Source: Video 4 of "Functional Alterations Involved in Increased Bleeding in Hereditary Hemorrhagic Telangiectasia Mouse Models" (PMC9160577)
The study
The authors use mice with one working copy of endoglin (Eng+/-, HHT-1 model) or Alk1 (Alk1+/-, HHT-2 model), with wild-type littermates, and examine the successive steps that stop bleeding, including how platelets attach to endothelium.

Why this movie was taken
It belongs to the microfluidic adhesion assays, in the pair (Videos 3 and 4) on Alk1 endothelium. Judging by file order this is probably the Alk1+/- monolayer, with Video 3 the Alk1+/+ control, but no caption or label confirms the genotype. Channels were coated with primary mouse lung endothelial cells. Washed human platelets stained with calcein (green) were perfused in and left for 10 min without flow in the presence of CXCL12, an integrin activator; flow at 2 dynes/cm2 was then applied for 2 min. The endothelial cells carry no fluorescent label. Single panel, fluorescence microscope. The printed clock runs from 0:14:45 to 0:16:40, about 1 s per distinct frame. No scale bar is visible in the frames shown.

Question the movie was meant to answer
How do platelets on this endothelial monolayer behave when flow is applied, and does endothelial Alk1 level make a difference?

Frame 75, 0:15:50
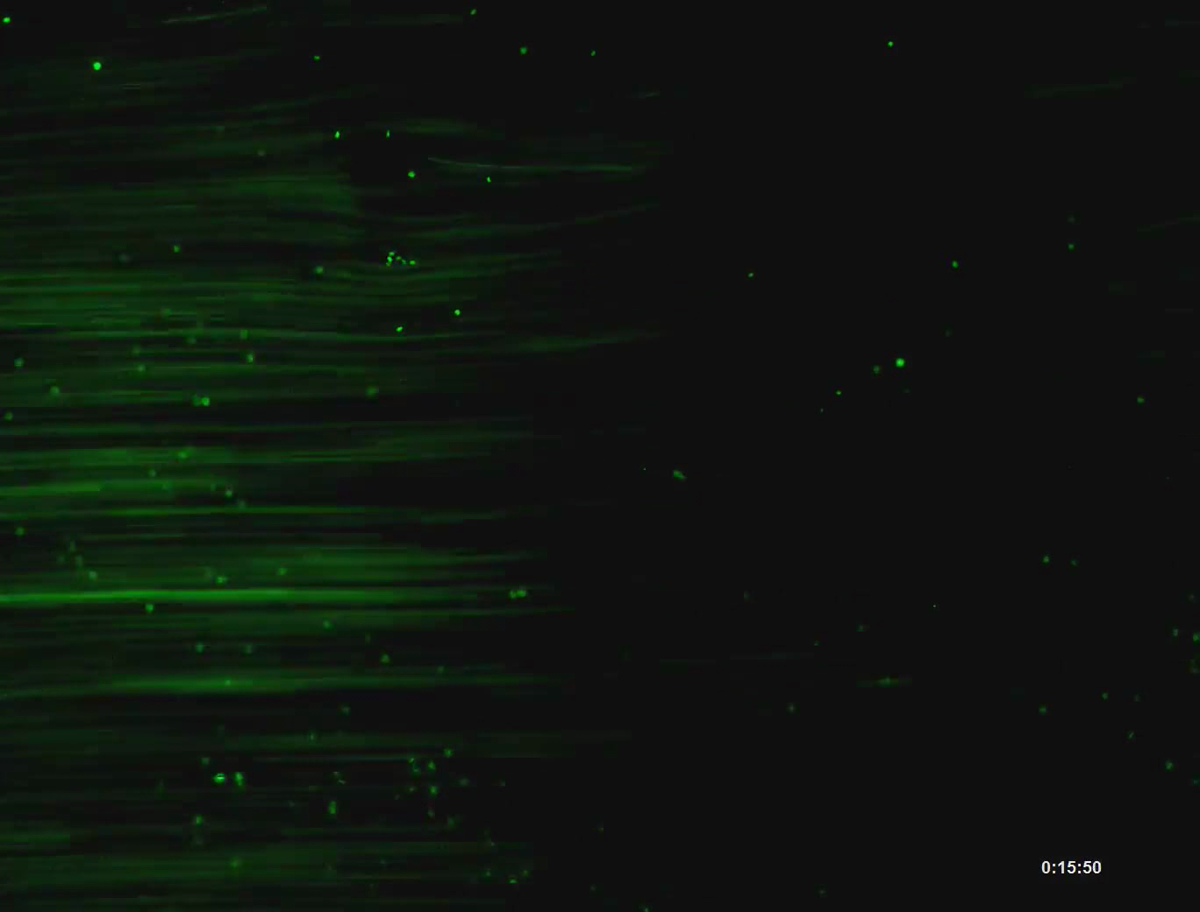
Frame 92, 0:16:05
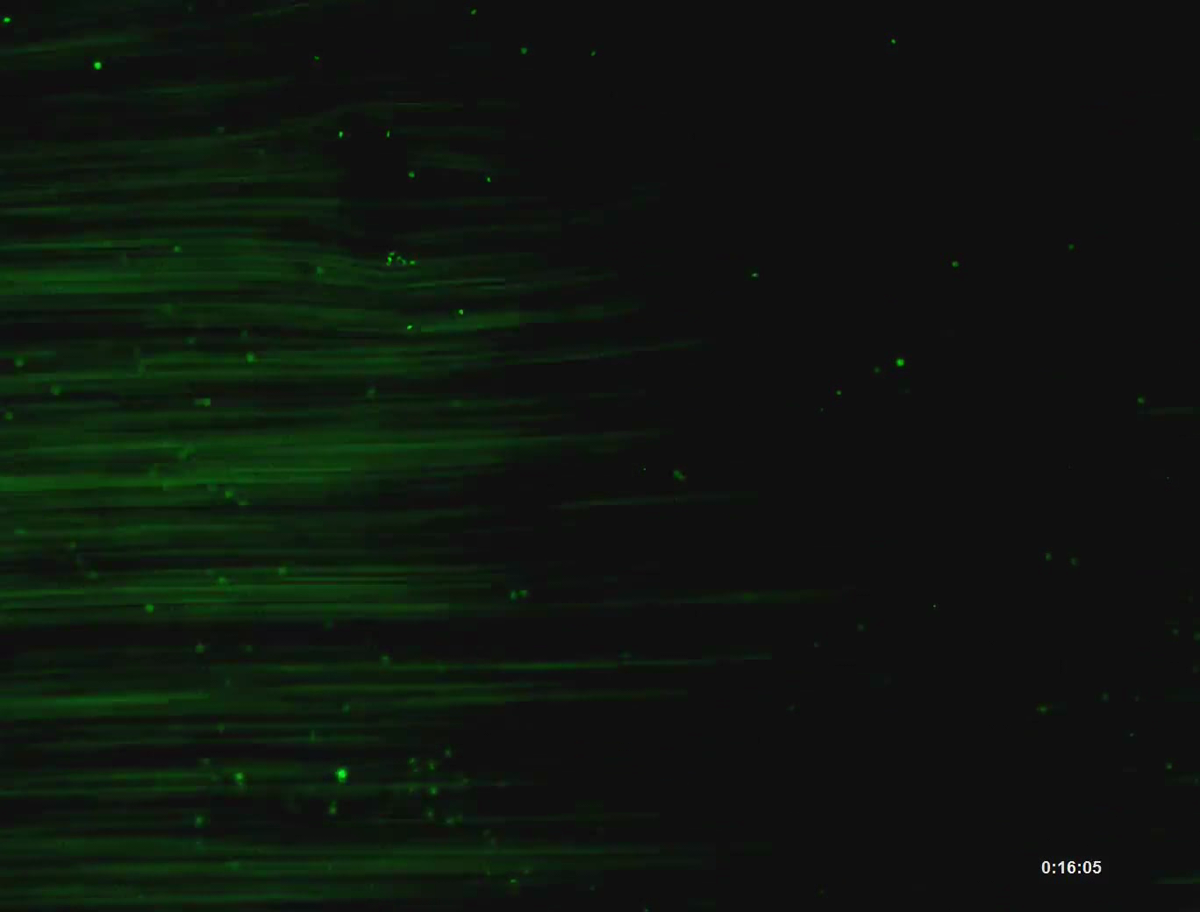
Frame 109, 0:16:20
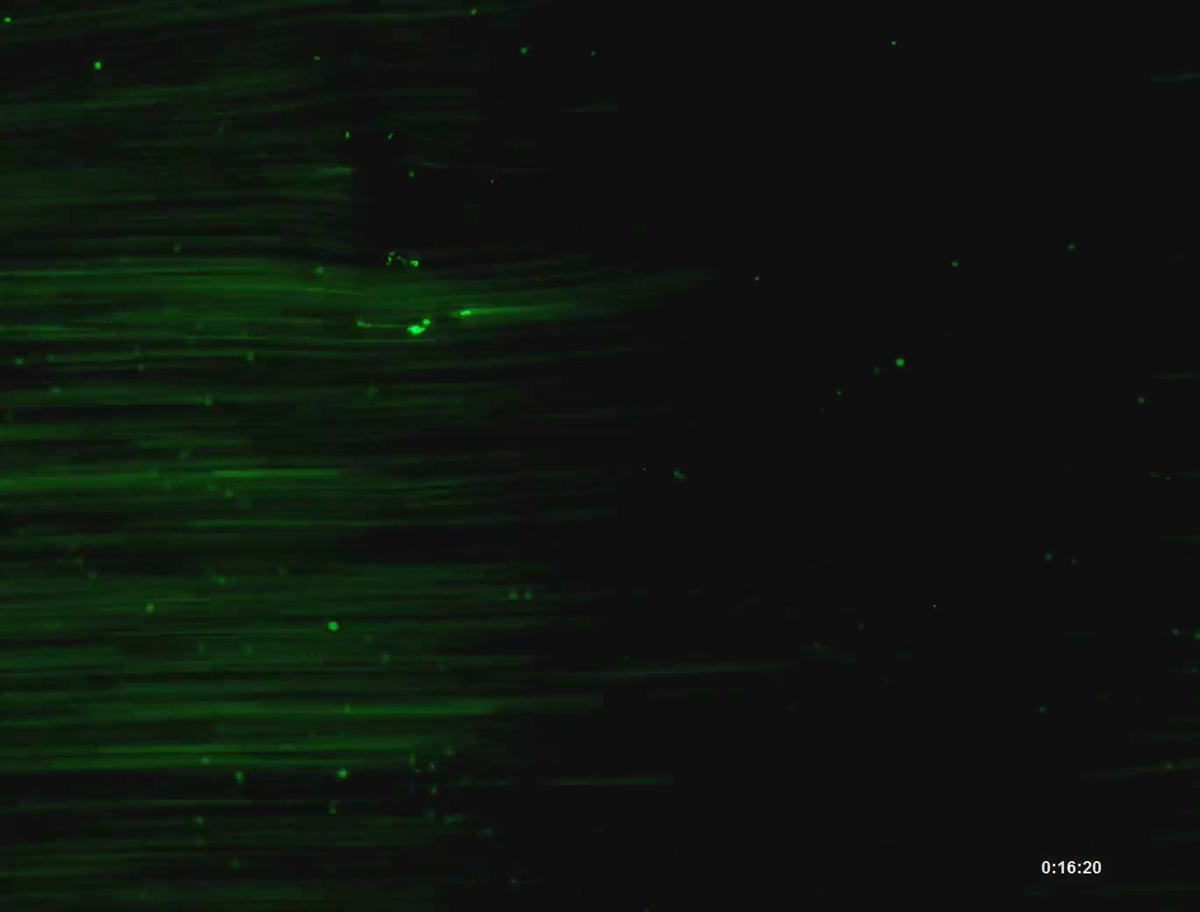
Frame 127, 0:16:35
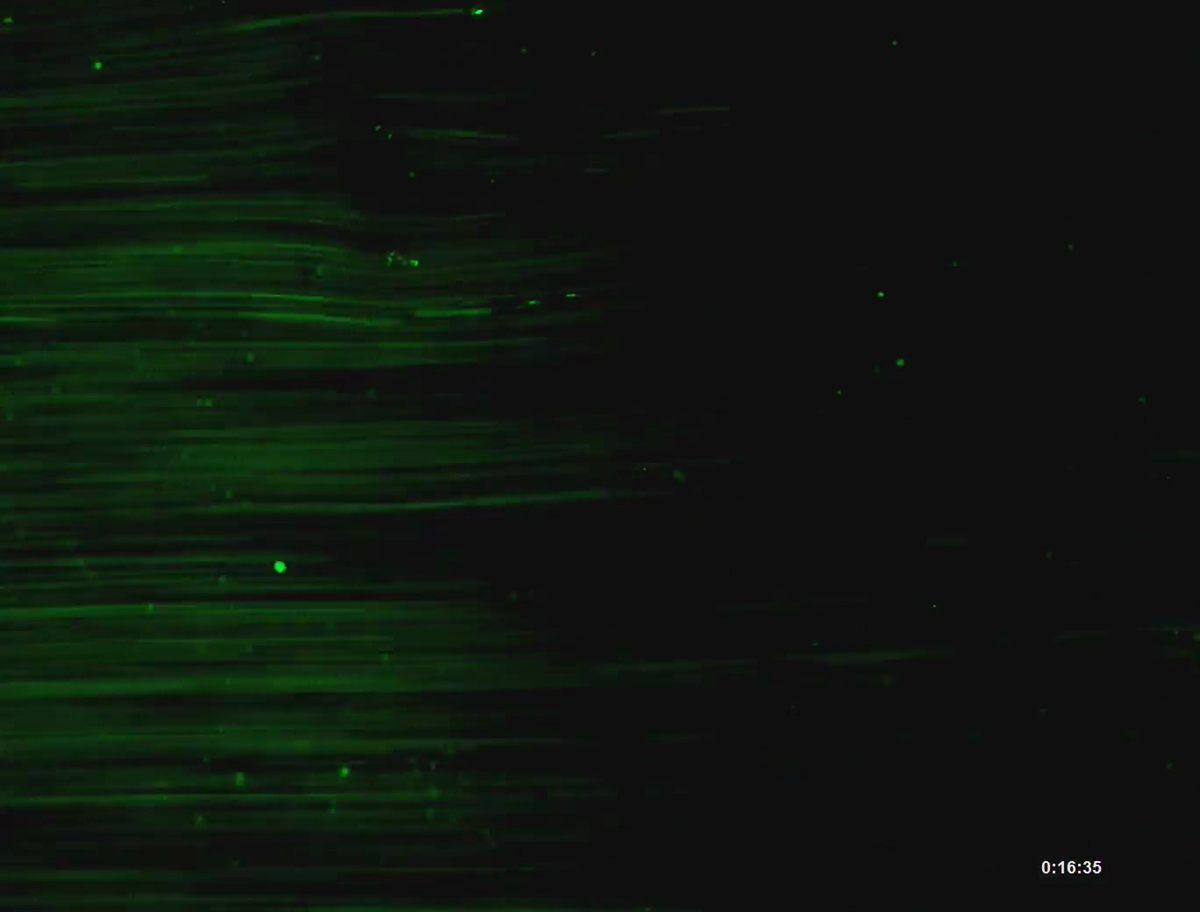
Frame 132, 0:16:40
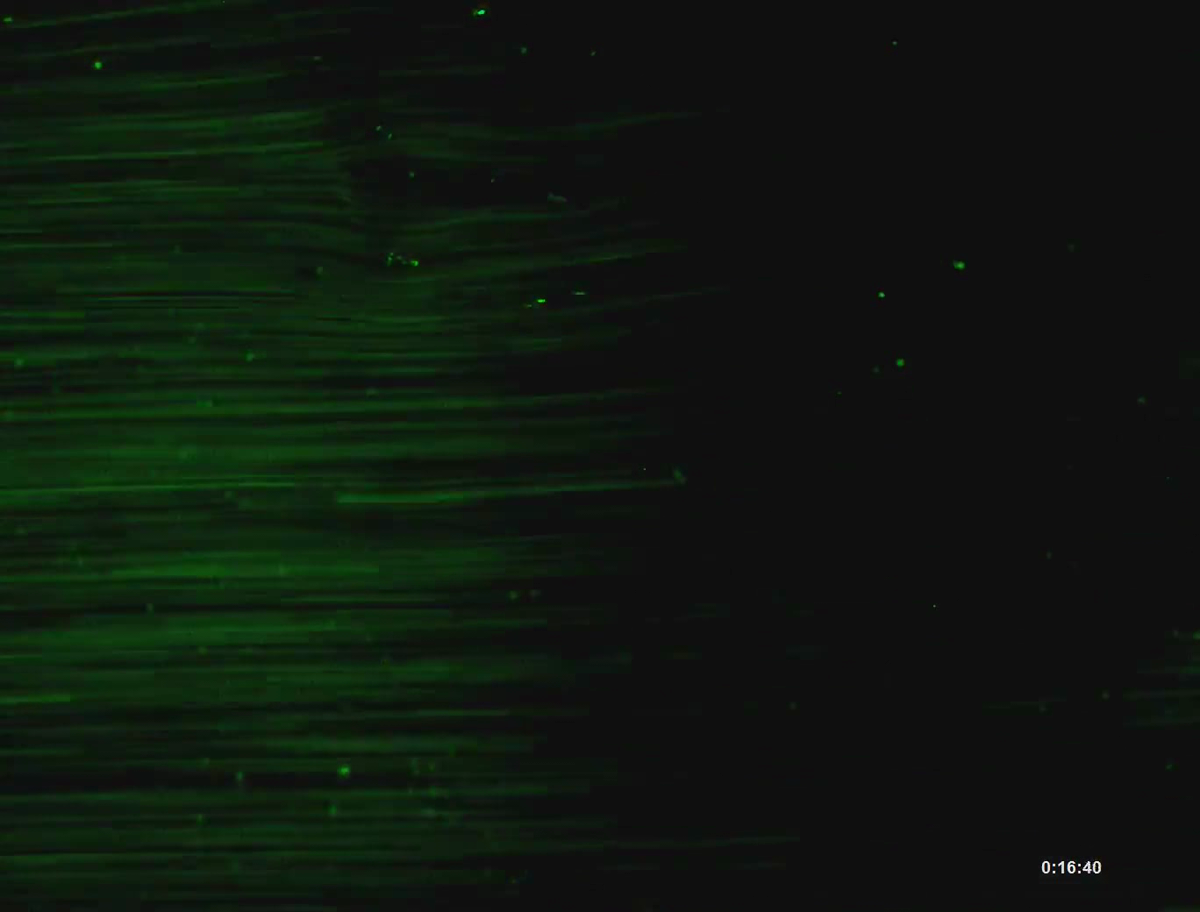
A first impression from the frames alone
A group and a separate platelet ahead of it jump the same distance in the same second. Seen: between 0:16:21 and 0:16:22 the group and its leader move about a dozen body widths by nearly equal amounts while other attached platelets stay fixed, then slow together; at 0:16:36 to 0:16:40 the middle body and leader again move in the same seconds with constant spacing. Established: membrane tethers and VWF strands can couple platelets under shear. Inference: an unseen link or a common mobile substrate joins them. A simple collision would not readily keep the spacing constant.

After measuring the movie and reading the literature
Platelets apparently strung on one unseen, slipping line
In one event in one of four movies, three platelet bodies spread over about 330 pixels jittered in step and then slipped about 100 pixels downstream with their spacing kept, as beads on one unseen strand would, but the strand itself was never seen or stained.

What could not be tested comes first: nothing is stained, the strand is invisible, frames are a second apart, and no blockade exists. The claim covers one train, with one large slip and one small later move, in one of four movies.

The first reader saw a clump and a platelet ahead of it jump together. The pixels confirm this and add a faint third platelet about 290 px farther downstream. Between frames 111 and 114 the clump's upper lobe, the leader and the third platelet moved 103, 101 and 105 px; spacings went from 42 to 40 and from 291 to 294 px. The median step of stable spots was zero, and 35 of 53 bright detections stayed within 2 px; most of the rest were movers or streaks. Agreement is not perfect second by second: in the first second the moves were 69, 77 and 77 px, then blurred images give uneven steps. The lower lobe went only 94 px, and the third platelet is barely detectable mid-jump.

The pairing is older than the jump. Leader and third platelet arrived about 285-288 px apart at frames 43-45 and their steps correlate at 0.97 over frames 48-99; the follower correlates with the leader at 0.75. After the slip, r is 0.98-0.99. Against this, follower-leader spacing wandered by about 8 px, the follower once crept alone, correlation fell to 0.55 when the clump-building frames were included, and one off-line fixed spot reached 0.64 with the leader. The follower's early membership is therefore less secure.

A physical link is the best reading (about 90%). An endothelial VWF string is the leading identity (about 50%, untested): such strings recruit platelets and can detach mechanically. Other fibres remain open; platelet tethers of about 30 um are probably too short, but there is no scale bar. Bodies landed on the follower just before the slip; that their drag caused it is conjecture.

The S3 arrow points left, but wakes and 41 of 44 clear slow movers point right, so the slip is downstream.

The search found no such pair in three other movies; only one of them was a fair test, and no genotype conclusion follows. The source passages and the figure of this experiment report retained fluorescence only. Beyond PMC7197795, what remains is a single tracked slip on mouse endothelium: a modest new case of a known kind.

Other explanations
Linked by something else:
1. Fibrin, DNA, matrix or debris fibre, about 27%. Same mechanics, not distinguishable here; plasma-free buffer makes fibrin less likely.
2. Platelet membrane tethers, about 8%. PMC13385270 gives up to about 30 um; the L-X gap is probably longer, but there is no scale bar.
3. Narrow strip of moving endothelium or substrate, about 5%. Most nearby spots stayed fixed, but the endothelium is unlabelled.
Not linked:
4. Independent platelets answering shared flow pulses, about 7%. For: the r=0.64 of the off-line spot at (411,174) and the 0.60/0.51 of a distant pair. Against: near-equal 101-105 px slips and kept spacing; most other attached spots correlate weakly.
5. Coincidence, misidentified X, collision, or new leader captured after the jump, together with drift, splice or compression, about 3%. Field step was 0.00 px; L was followed from frame 45; the faint X across frames 112-113 is the weakest point.

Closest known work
Nearest, PMC7197795 (opened, passages): VWF strings on histamine-stimulated HUVEC seen with GPIb-alpha beads at 5 dyne/cm2; minor detachment without ADAMTS13, attributed most likely to mechanical disruption of surface attachment. Same: long strings in buffer flow that can come off mechanically. Differs: human endothelium, beads, 36 s frames, identified VWF. Left as new: one roughly 1 s record of several platelets slipping and holding again with spacing kept, on mouse lung endothelium, strand unidentified.
PMC8652131 (opened, passages): VWF strings unfurl from endothelium, anchored by an unknown mechanism, and recruit platelets; fixed and stained end points.
PMC13385270 (opened, passages): platelet tethers up to about 30 um, some appearing to connect two platelets.
PMC3612042, PMC6508891, PMC6053440: abstracts in search results only, not opened. Searches covered open PMC titles and abstracts, so an earlier description of slipping strings may exist.

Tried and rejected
Stage drift, duplicate frames and compression. Common pulsation, by correlating all tracked spots and all pairs in four movies: made unlikely, not excluded. Upstream recoil, suggested by the left-pointing arrow in S3: rejected from wakes and creep, with only weak support from a check. The crop in checks missed the leader and was redone in checks. No convincing upstream member, strand or anchor was found; extrapolating an anchor from step sizes was dropped as too uncertain.

